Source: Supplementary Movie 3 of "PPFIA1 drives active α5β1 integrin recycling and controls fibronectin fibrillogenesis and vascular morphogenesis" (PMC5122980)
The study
The authors study the adaptor protein PPFIA1 (liprin-α1) in endothelial cells, the cells that line blood vessels, asking about its part in integrin traffic, fibronectin deposition and vessel formation. Besides cultured human endothelial cells, they use living zebrafish embryos in which Ppfia1 is knocked down.

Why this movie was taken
It belongs to the zebrafish part, where the heart and vessels of knockdown embryos are examined. It shows one live Tg(kdrl:EGFP) embryo at 48 h post-fertilization, injected at the single-cell stage with a morpholino that blocks translation of ppfia1. EGFP is expressed in endothelial cells and is shown here in grey, brighter where there is more signal. The caption calls it time-lapse confocal fluorescence microscopy. There is a single panel of 16 frames; no control embryo is shown. Frame interval, total duration and scale are not given, and no clock, scale bar or structure labels are printed. A separate movie shows the same embryo in phase contrast.

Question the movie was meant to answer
What is the state of heart activity in a ppfia1 knockdown embryo at this stage?

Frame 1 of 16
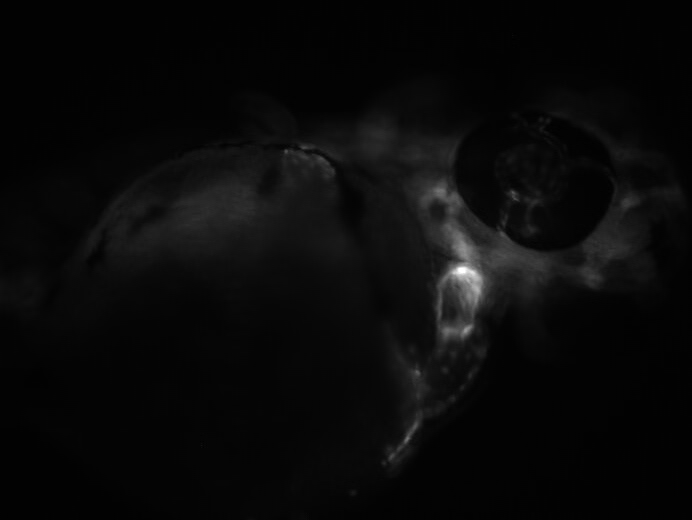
The heart of a two-day zebrafish embryo is a two-chambered pump, seen here through its endocardium, the endothelial lining that carries kdrl:EGFP. The beating muscle around it is unlabelled, so contraction will show only as movement of this lining. Normally, pacemaker cells at the venous inflow start a wave that empties the atrium, pauses at the atrioventricular canal, then empties the ventricle into the outflow tract, while endocardial cushions at the canal limit backflow.

The ventricle is probably the compact, strongly labelled sac below the eye, continuous with a hazier outflow region toward the head. Its lining encloses a dark, open lumen and narrows to a bright border that fits the atrioventricular canal. Beyond it, the atrium appears as a larger, faint sac of scattered endocardial cells, reaching toward the inflow along the yolk. Both chambers have therefore formed and are lined by endothelium despite ppfia1 knockdown. They lie nearly end to end, which could reflect incomplete looping or just the viewing angle, and without a control I can't decide.

The test is whether the chambers beat, in what order and how strongly. A single frame cannot tell a relaxed ventricle from an arrested one.

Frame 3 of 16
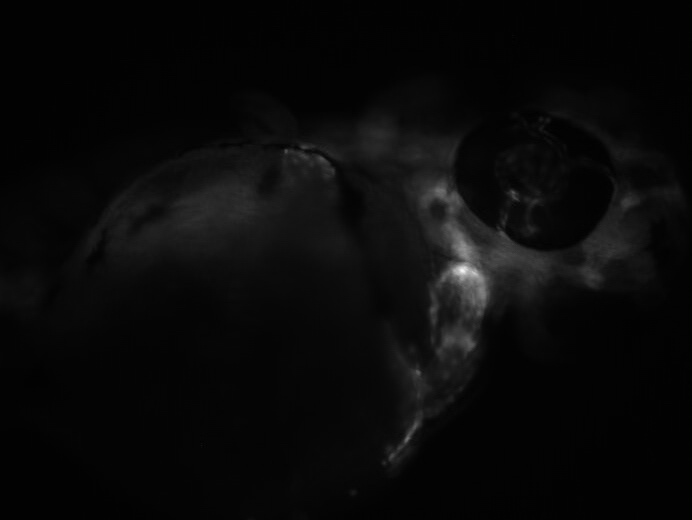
The heart is beating: the atrium is emptying while the ventricle fills, so ppfia1 knockdown has not abolished contraction or coupling between the chambers. The ventricular endocardium first widens by about a seventh, its yolk-side and outer walls moving apart about equally and its length hardly changing; then the whole sac widens further and lengthens by about a fifth. The atrioventricular canal moves toward the inflow, and the faint atrial lining draws in, its outer wall shifting toward the yolk. The eye and the vessel along the yolk hold still, so this is chamber motion and not embryo drift.

Opposite volume changes fit atrial muscle squeezing blood through the canal and stretching a relaxed ventricle. At the intermediate moment the canal lining shows as two bright patches with a gap, perhaps its opposing walls, but blood is unlabelled, so forward flow is inferred. The first frame therefore caught the ventricle in a smaller state, probably near the end of its contraction, though its lumen was still open. Rate and ejection strength remain unknown without a time scale or a full cycle.

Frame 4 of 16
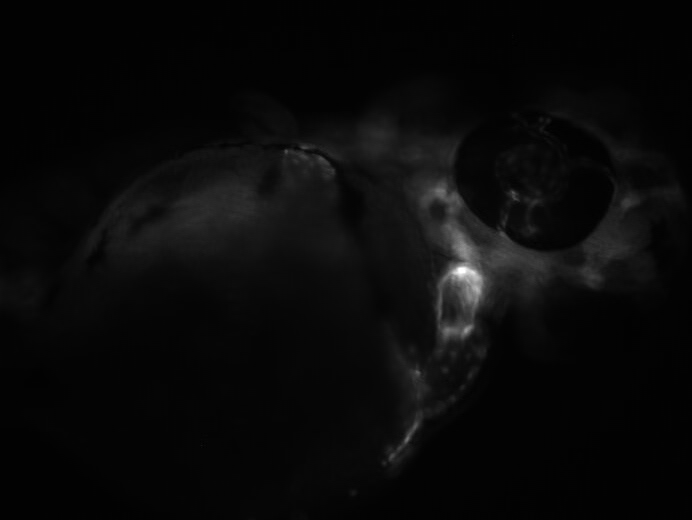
The ventricle has now contracted while the atrium refills, completing the other half of the beat: the chambers alternate, as they should when excitation passes from atrium to ventricle with a delay. The ventricular endocardium shortens by about a sixth and narrows by about a quarter. Its outflow end barely moves, so the muscle draws the atrioventricular canal toward it. The lining also looks brighter and sharper, probably because the same cells are packed into a smaller surface or shift into focus, not because of new EGFP.

The atrial wall bulges outward, spreading its endocardial cells into separate spots. Venous return probably fills it, helped by the canal's retreat. The canal lining now forms a nearly continuous band, smeared along the heart's long axis as if it were still moving during the exposure. The band is therefore poor evidence of closure, and leakage back into the atrium can't be excluded without visible blood.

The ventricular lumen stays open, so emptying is incomplete in this view. The switch fits within one frame interval, so intermediate stages are missed and rate remains unknown.

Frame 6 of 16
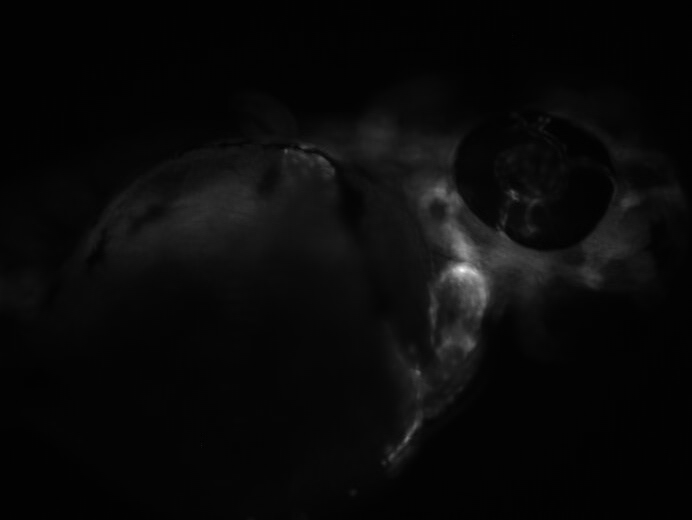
The heart has refilled its ventricle in two steps, repeating the sequence of the first beat. The ventricle relaxes first: its endocardium widens by about a seventh and becomes uneven along the yolk side while its length hardly changes. The atrium is still distended at that point, so this early widening probably reflects muscle relaxation with some passive filling. The canal is then at its closest to the outflow and almost still, so its lining resolves into two bright patches with a gap; whether the canal is open cannot be read from this.

The atrium then contracts, its outer wall drawing in and its spotted lining crowding toward the inflow. The canal moves the same way, leaving the ventricle roughly a third wider and a fifth longer than at its smallest. Atrial contraction therefore probably supplies most of the filling.

The return of the same phases after three frames suggests a regular rhythm with consistent atrioventricular coupling in this knockdown embryo. If frames were skipped, however, several beats could look like one, so the rate stays unknown.

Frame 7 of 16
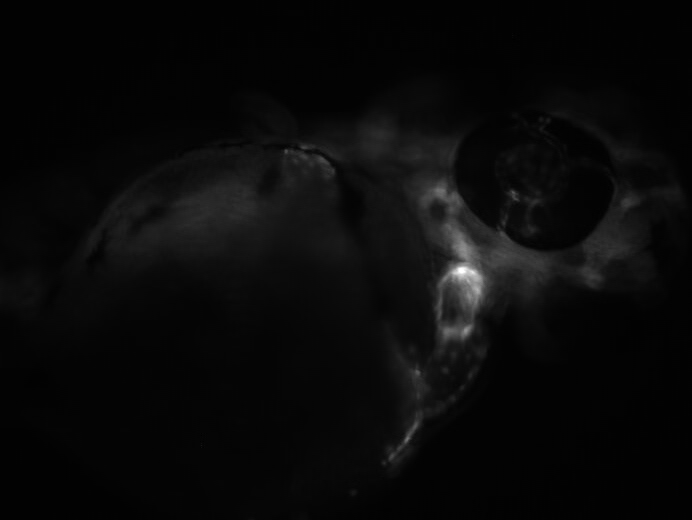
The ventricle contracts for a second time in the sequence, and the atrium refills with it, so the three-frame pattern holds and this beat closely matches the one before. The ventricular endocardium shortens by about a sixth and narrows by a fifth to a quarter, with its outflow end again almost fixed and the canal pulled toward it. If the unseen depth shrinks as much as the width, the enclosed volume falls by about half. Normal embryos at 48 hpf eject about 50% of ventricular volume in other work (PMC13262856), so this would be substantial pumping despite ppfia1 knockdown, though it is a rough estimate from one plane and blood ejection itself is not visible.

Fine streaks run lengthwise in the smaller ventricle's lining. They are probably endocardial cells smeared along the chamber as it shortens during the exposure, because the canal lining is drawn out the same way into a band. The atrium's outer wall bulges out as its endocardial cells spread apart. The similar excursion in both beats argues against alternating strong and weak beats or dropped ventricular beats within the sampled frames.

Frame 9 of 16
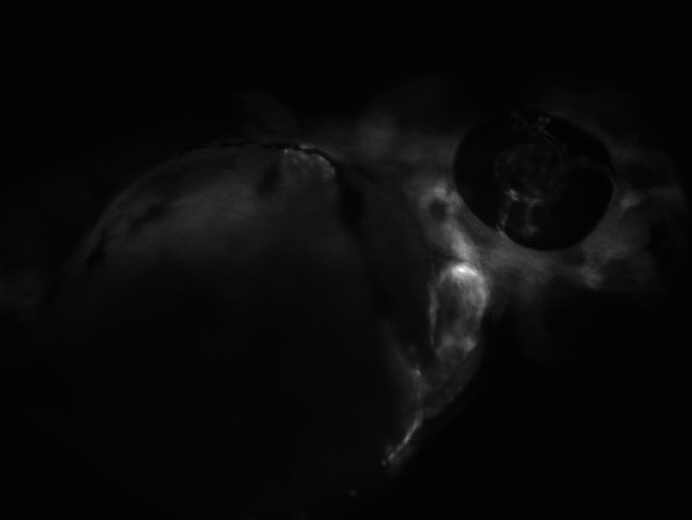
The heart fills its ventricle for a third time in the same order, so relaxation followed by atrial contraction is a repeatable cycle in this knockdown embryo. The ventricle first widens by about a tenth with almost no lengthening, while the atrium stays distended. The endocardium looks mottled and sharp at that point, probably because the walls are nearly still between ventricular relaxation and the atrial kick, though a focus shift could contribute.

The canal lining then resolves into two short, curved bright segments with a gap between them. They are probably opposing parts of the canal wall, seen clearly because the canal is nearly still; the gap does not show whether blood can pass. In normal zebrafish at 48 hpf, endocardial cells here have become cuboidal (PMC3962429), which could help explain their strong signal.

The atrium then contracts: its outer wall draws in, its cell spots blur together, and the canal moves toward the inflow. The ventricle ends a little under a fifth longer and about 30% wider than in systole, matching earlier fillings, so filling shows no sign of weakening.

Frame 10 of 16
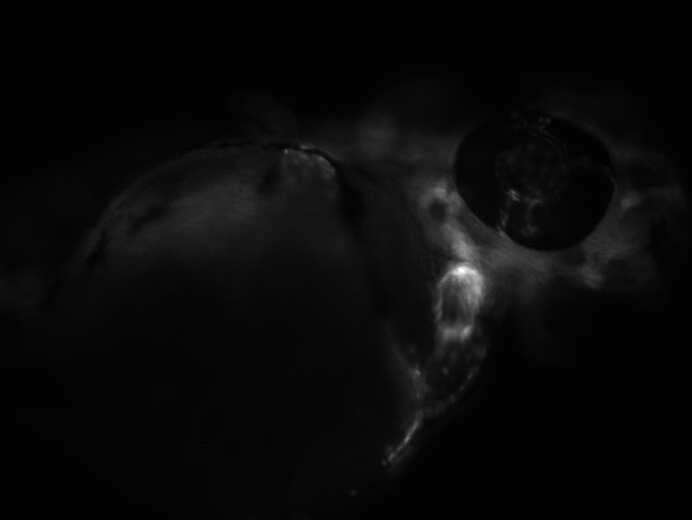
The ventricle contracts for a third time and the atrium refills, so this knockdown heart keeps its chamber alternation without visible weakening. The ventricular endocardium shortens by about a seventh and narrows by roughly a fifth. Both side walls move inward while the outflow end stays nearly fixed, which fits muscle shortening around the chamber as well as along it, with no obviously still stretch of wall in this view.

The lengthwise streaks reappear, and the canal lining is again a smeared band, brightest on the side away from the yolk. Both fit a ventricle still shortening during the exposure, so they tell us about timing in the beat and not about canal closure.

As the atrium distends, its endocardium resolves into a beaded row along the outer wall. The beads are probably the thicker, nucleus-containing parts of very flat cells, where more cytoplasmic EGFP collects, separated as filling stretches the sheet. Forward flow and rate remain unmeasured.

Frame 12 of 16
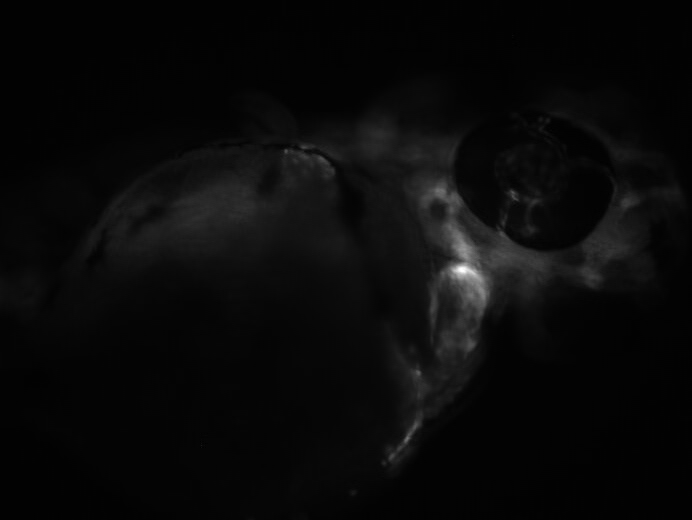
The heart completes its fourth filling in the same order, so atrioventricular coupling holds in this knockdown embryo. The ventricle first stays as short as in systole and widens only slightly, with its endocardium sharply mottled. It is probably near standstill there, around end-systole or the start of relaxation. The canal lining forms two curved segments, and just upstream the distended atrium shows a row of separate endocardial spots. The atrium then contracts: its outer wall draws in, its spots smear together, and the canal descends toward the inflow. The ventricle ends about a fifth wider and a quarter longer, so most of the filling again accompanies the atrial kick.

The lengthwise streaks vanish while the ventricle is still small, which argues against compression folds and supports motion blur, because folds should persist as long as the lining is compressed.

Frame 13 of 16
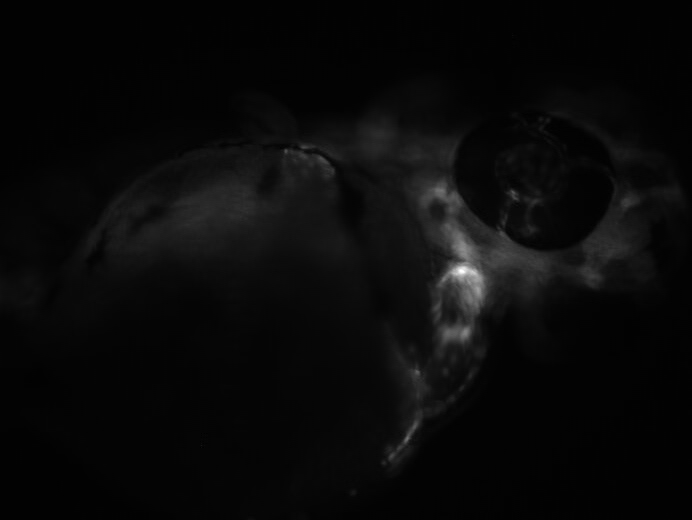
The ventricle ejects for the fourth time while the atrium refills, so the same alternation persists in this knockdown embryo. The ventricular endocardium shortens and narrows by roughly an eighth each, less than in earlier strokes. Its outflow end stays fixed as the contracting muscle pulls the atrioventricular canal toward it.

The lining was probably still moving when imaged. The yolk-side wall breaks into short oblique streaks, as expected if its cells were being drawn inward and toward the outflow. The canal is smeared into a band with a brighter patch on the side away from the yolk. The atrial endocardial cells, by contrast, remain compact spots along a distended outer wall, so the atrium seems to move more slowly here, perhaps nearing the end of filling. That difference within one frame supports motion blur, since a focus shift would be expected to soften the whole heart.

If so, this is mid-to-late systole, and the smaller excursion probably reflects a stroke caught before its end, not a weaker one. Rate and forward flow remain unknown.

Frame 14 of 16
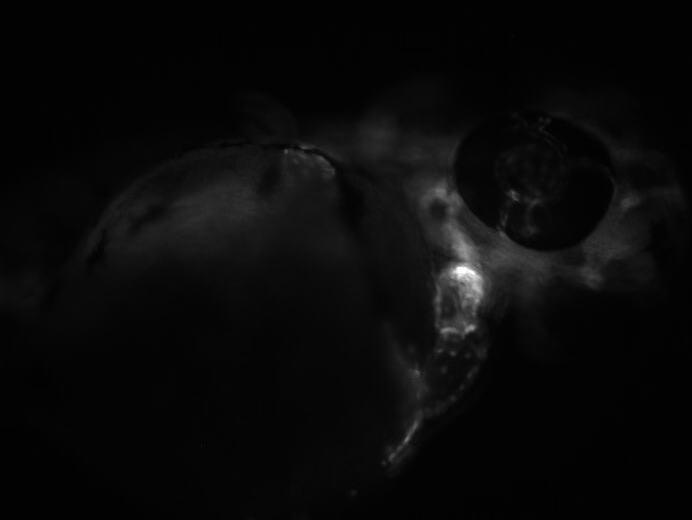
The ventricle is finishing its fourth contraction and comes almost to rest near its smallest size, before any clear refilling. Its endocardium is a little under a tenth shorter and narrower than in the previous frame, as the canal makes a last small move toward the outflow. The streaks give way to sharp mottling as it slows, which supports motion blur and mid-to-late systole in the previous frame.

The atrium stays distended. Its endocardial spots near the canal shift toward the ventricle more than those farther upstream, so the ventricle's pull probably still stretches the atrial end.

The canal lining again shows two curved segments with a gap although the ventricle has not begun to widen, so this appearance goes with a nearly still canal and is no sign of opening.

At this step the ventricle had widened in earlier cycles, lately by less each time, and now not at all. Sampling is probably drifting earlier in the beat, without requiring weaker relaxation.

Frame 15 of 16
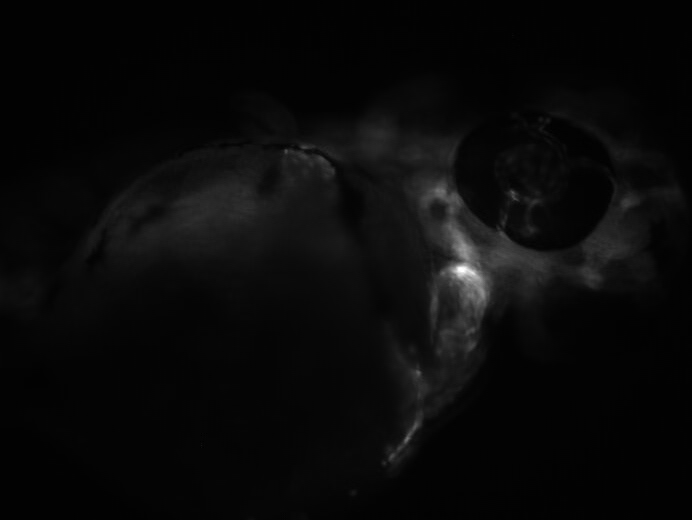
The heart is filling its ventricle for a fifth time, so atrial contraction again follows ventricular systole in this knockdown embryo. The ventricular endocardium widens by about a fifth and extends toward the inflow, while its outflow end barely moves. The atrium's separate endocardial spots smear out, as expected if its muscle is squeezing the chamber quickly and pulling the canal toward the inflow.

The canal lining leaves a faint, broken trace close to its end-systolic position, with a second, dimmer edge nearer the inflow. Probably one exposure caught the canal first near rest and then displaced, rather than two structures forming. The ventricular lining is streaked too, although the chamber is now expanding, which again points to motion and not to compression folds.

Catching this rapid filling still under way fits sampling that is drifting earlier in the beat, so a slightly less expanded ventricle than in earlier fillings need not mean a weaker atrial stroke. Without blood in view, forward flow remains inferred, and the beating rate is still unknown.

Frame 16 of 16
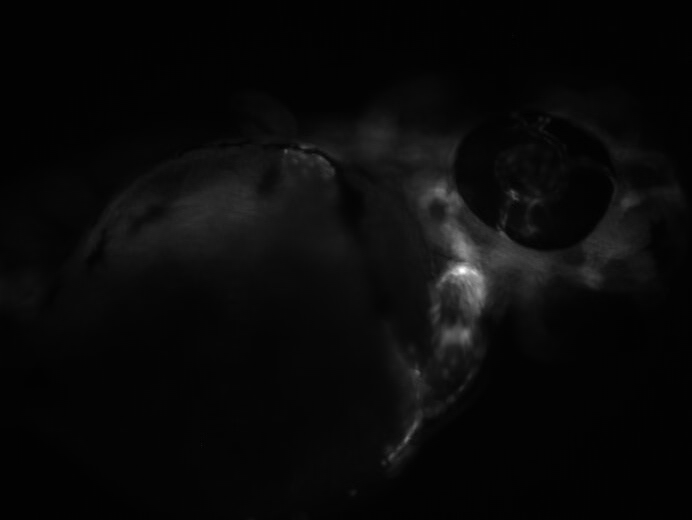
The ventricle is contracting for the fifth time while the atrium is again distended, so this knockdown heart keeps its chamber alternation to the end. The ventricular endocardium narrows slightly and the canal is pulled toward the fixed outflow end. The canal lining is smeared lengthwise into a broad band and the ventricle's yolk-side wall into oblique streaks, so both were probably moving fast during the exposure. The atrial endocardial cells stay as beads along the outer wall, little blurred.

The ventricle is less shortened than in earlier systolic frames. Given the drift toward earlier phases, this is more likely mid-systole than a weaker stroke, and if no beats were skipped, one beat lasts slightly longer than three frames.

Overall, ppfia1 knockdown leaves this embryo with a rhythmic, coupled, visibly contracting heart, with no clear weakening or dropped beats in the sampled frames. Absolute rate, output, valve competence and milder defects remain unresolved without timing, visible blood or a control.

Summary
The embryonic heart is a two-chambered pump. Its unlabelled muscle moves the kdrl:EGFP-positive endocardium, so chamber motion reports the beat. In frame 1 the ventricle is small and the atrium distended. By frame 3 the atrium has drawn in, the ventricle is longer and wider, and the atrioventricular canal has moved toward the inflow. By frame 4 the ventricle has shortened and the atrium refilled.

This cycle recurs, with the ventricle full or filling at 3, 6, 9, 12 and 15 and contracting or contracted at 1, 4, 7, 10, 13 and 16. Between them, in frames 2, 5, 8, 11 and 14, the ventricle is short and nearly still and the atrium distended. In the first three complete strokes the ventricle shortens by about a sixth and narrows by a fifth to a quarter, which would roughly halve its volume if depth follows width. Its outflow end stays nearly fixed while the canal moves. Later systolic frames (13, 16) catch the ventricle less shortened and more blurred, probably because sampling drifts earlier in the beat. If no beats were skipped, one beat lasts slightly over three frames. Times in seconds can't be given.

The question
The heart of this ppfia1 knockdown embryo is active. Atrium and ventricle alternate, with no dropped beat or clear weakening in the sampled frames, and the separate phase-contrast recording of the same embryo shows the same regular alternation. The movie answers this clearly for the presence of beating and partly for its quality. The best evidence is small ventricle with distended atrium in frames 1, 4, 7 and 10, against the opposite state in 3, 6, 9 and 12; frames 13–16 continue it. The rough halving of volume is close to the ejection fraction of about 50% reported for normal embryos at this stage (PMC13262856). The atrium-to-ventricle order assumes that successive frames fall within one beat; a beat of about one and a half frames would give the same pictures with the order reversed. Rate, true ejected volume, valve competence and blood flow remain unresolved. With one embryo, no control and no check of knockdown efficiency, a milder defect can't be excluded. A valve defect could also appear later: in other zebrafish work, losing fibronectin 1b left canal flow unchanged at 48 hpf but caused abnormal valves by 96 hpf (PMC4894956).

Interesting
The chambers lie nearly end to end. This could mean incomplete looping, but a side view could look the same. Stretching by gross pericardial oedema is less likely, because in the phase-contrast recording the pericardial wall follows the atrium closely. Confidence is low. Compare looping angle and pericardial area in frontal views of control, knockdown and mRNA-rescued siblings.

The ventricle and canal show a strong, dense endocardial signal, whereas atrial cells appear as faint, separate spots. Atrial cells may be flatter, sparser or express less kdrl, or simply lie out of focus. The difference is clear, its cause uncertain. Stop the heart briefly, image in three dimensions with a nuclear endothelial marker, and count cells in knockdown and control embryos.

The canal moves like a piston while the outflow end stays put. Ventricular shortening may therefore help stretch and refill the atrium, as frame 14 suggests. The motion is well supported, the suction effect speculative. Fast imaging with labelled blood cells could show whether atrial inflow follows canal movement and whether blood leaks backward.

